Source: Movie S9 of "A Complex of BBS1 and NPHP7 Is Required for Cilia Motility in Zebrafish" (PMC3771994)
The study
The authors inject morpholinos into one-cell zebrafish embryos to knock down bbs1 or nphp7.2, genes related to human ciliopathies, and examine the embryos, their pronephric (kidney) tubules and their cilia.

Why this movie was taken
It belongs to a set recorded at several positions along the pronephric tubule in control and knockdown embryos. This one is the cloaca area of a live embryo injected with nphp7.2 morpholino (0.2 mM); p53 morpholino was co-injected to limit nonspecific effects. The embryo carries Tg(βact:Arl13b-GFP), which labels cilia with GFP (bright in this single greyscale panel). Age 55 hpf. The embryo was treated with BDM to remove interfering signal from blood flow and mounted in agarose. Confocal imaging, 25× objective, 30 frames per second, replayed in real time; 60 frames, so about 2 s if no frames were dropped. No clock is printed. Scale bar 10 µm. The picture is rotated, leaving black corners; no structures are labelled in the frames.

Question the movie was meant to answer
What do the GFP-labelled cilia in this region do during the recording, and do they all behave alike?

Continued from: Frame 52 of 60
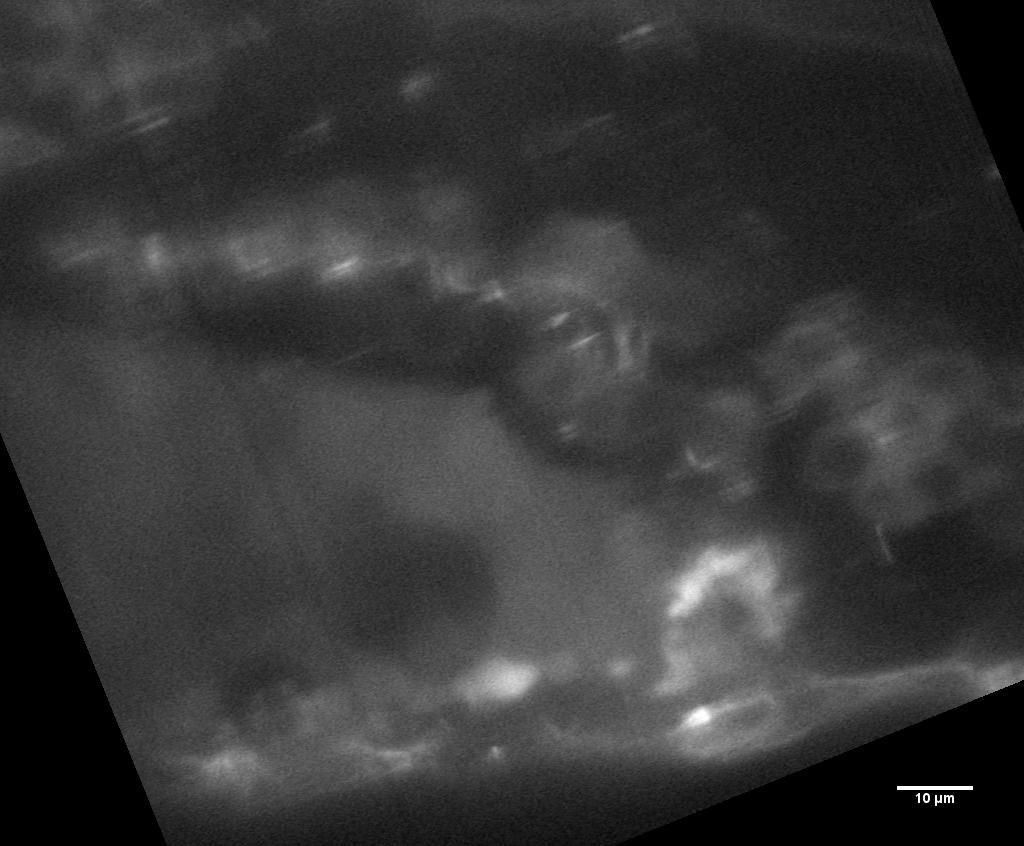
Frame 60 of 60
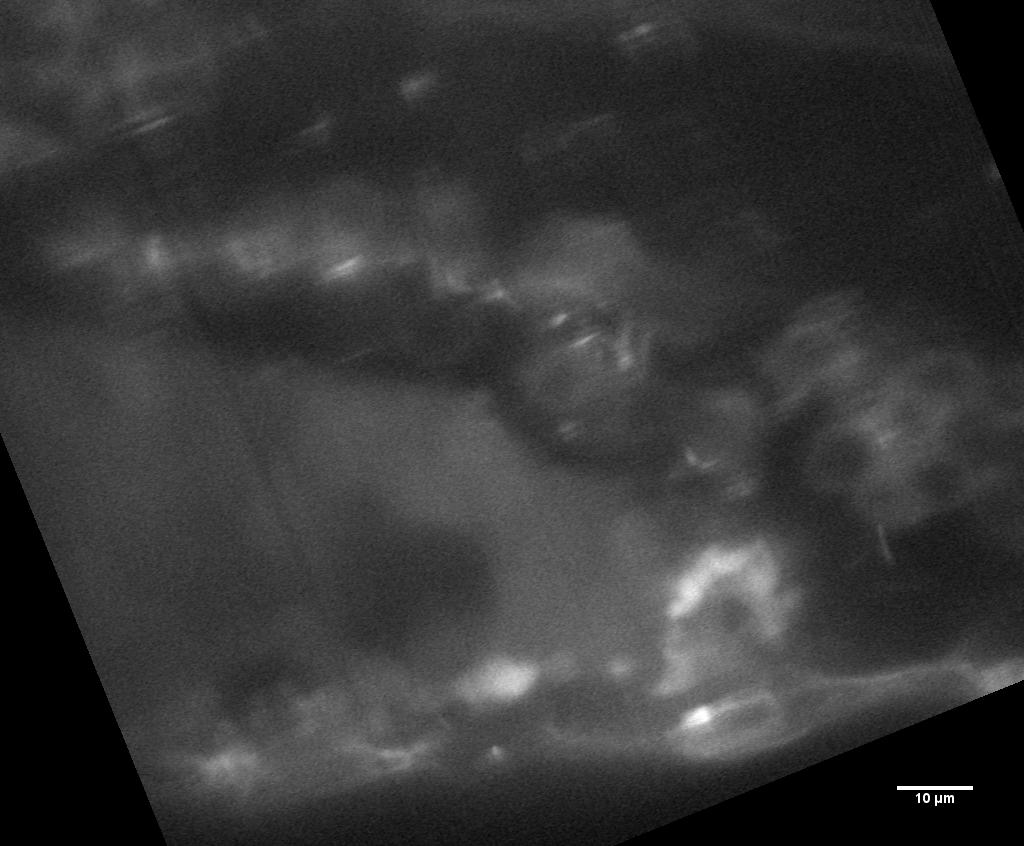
The motile cilium where the band turns is still active at the end, about 2 s in. It half-opens twice early in this interval, rests upright, splays fully for one frame, straightens, and is splayed again in the last frame, when label near its base brightens, probably because bent membrane overlaps there. The short rod farther from it also flips once more to a compact bright spot, while the nearer rod keeps its angle. The intense cilium within the band slides only slightly.

The curved cilium above the arch and the primary-type rods in surrounding tissue have not moved, and the arch does not contract.

The cilia therefore do not all behave alike: a few in the duct band stay motile despite nphp7.2 morpholino, intermittently and with small excursions, while others stay still. Control embryos filmed at the cloaca carry larger tufts that move in every frame, so the sparse movement here fits the reduced motility reported for these morphants. One plane of one embryo cannot prove it, and still cilia outside the duct are present in controls too. Beat frequency and fluid transport need faster imaging and flow tracking.

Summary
Motile cilia in the pronephric ducts normally help push filtrate toward the cloaca, whereas primary cilia usually serve as still sensors. Arl13b-GFP marks the membrane of both, so only movement separates them. In this nphp7.2 morphant, movement was confined to a few cilia along the band that is probably the distal duct. Where the band turns toward the cloaca, one cilium repeatedly pivoted from a fixed base, its tip swinging a few micrometres from an upright to a splayed position. It splayed at 0.1 s and from 0.33 to 0.47 s, rested upright from about 0.5 to 1.1 s, then switched often until about 1.5 s and a few more times up to 2 s. A short rod beside it flipped for single frames into a compact bright spot, at about 0.8, 0.9, 1.4 and 1.8 s. Further from the cloaca, an intense cilium slid by up to 1.7 µm along its length, most strongly before 0.6 s, and a fainter site flickered. The nearer short rod, the curved cilium above the arch and the rods in surrounding tissue stayed still. Luminal fluid was not visible.

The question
The cilia do not all behave alike. Some duct cilia move, each with its own timing and with rests; others stay still. Frames 3 and 4 show one cilium splaying while its neighbours hold, frames 16 to 34 show its rest, and frames 25 and 26 show the short rod flipping. Control cloaca movies of the same study show larger tufts moving in every frame, over about three times the area, as well as still rods outside the duct. The comparison fits the reduced or abnormal motility the authors report for nphp7.2 morphants, but each movie is one plane of one embryo. Duct identity is inferred, and 30 frames per second could hide cycles, so beat frequency, stroke quality and flow cannot be judged.

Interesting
1. One cilium rested for about 0.6 s and then resumed the same stroke. A failing motor switch or low beat drive could cause bouts; a beat briefly in step with the frame rate could imitate a rest. Confidence that it looked unchanged is high, that it paused moderate. Imaging at several hundred frames per second would decide.

2. Two short rods lie within a few micrometres of each other, yet only one flips. The still one could be a stalled motile cilium or a primary cilium in another plane; in the zebrafish duct even single cilia are 9+2 (PMC1781496). Confidence in the difference is high, in its cause low. Volumetric imaging with a lumen marker and dynein staining would separate these.

3. Many rods tilt by nearly the same angle, which is close to the angle by which the picture was rotated. Image smear along the camera axis is therefore likelier than planar polarity. Confidence is moderate. Imaging the same embryo after turning it would test this.

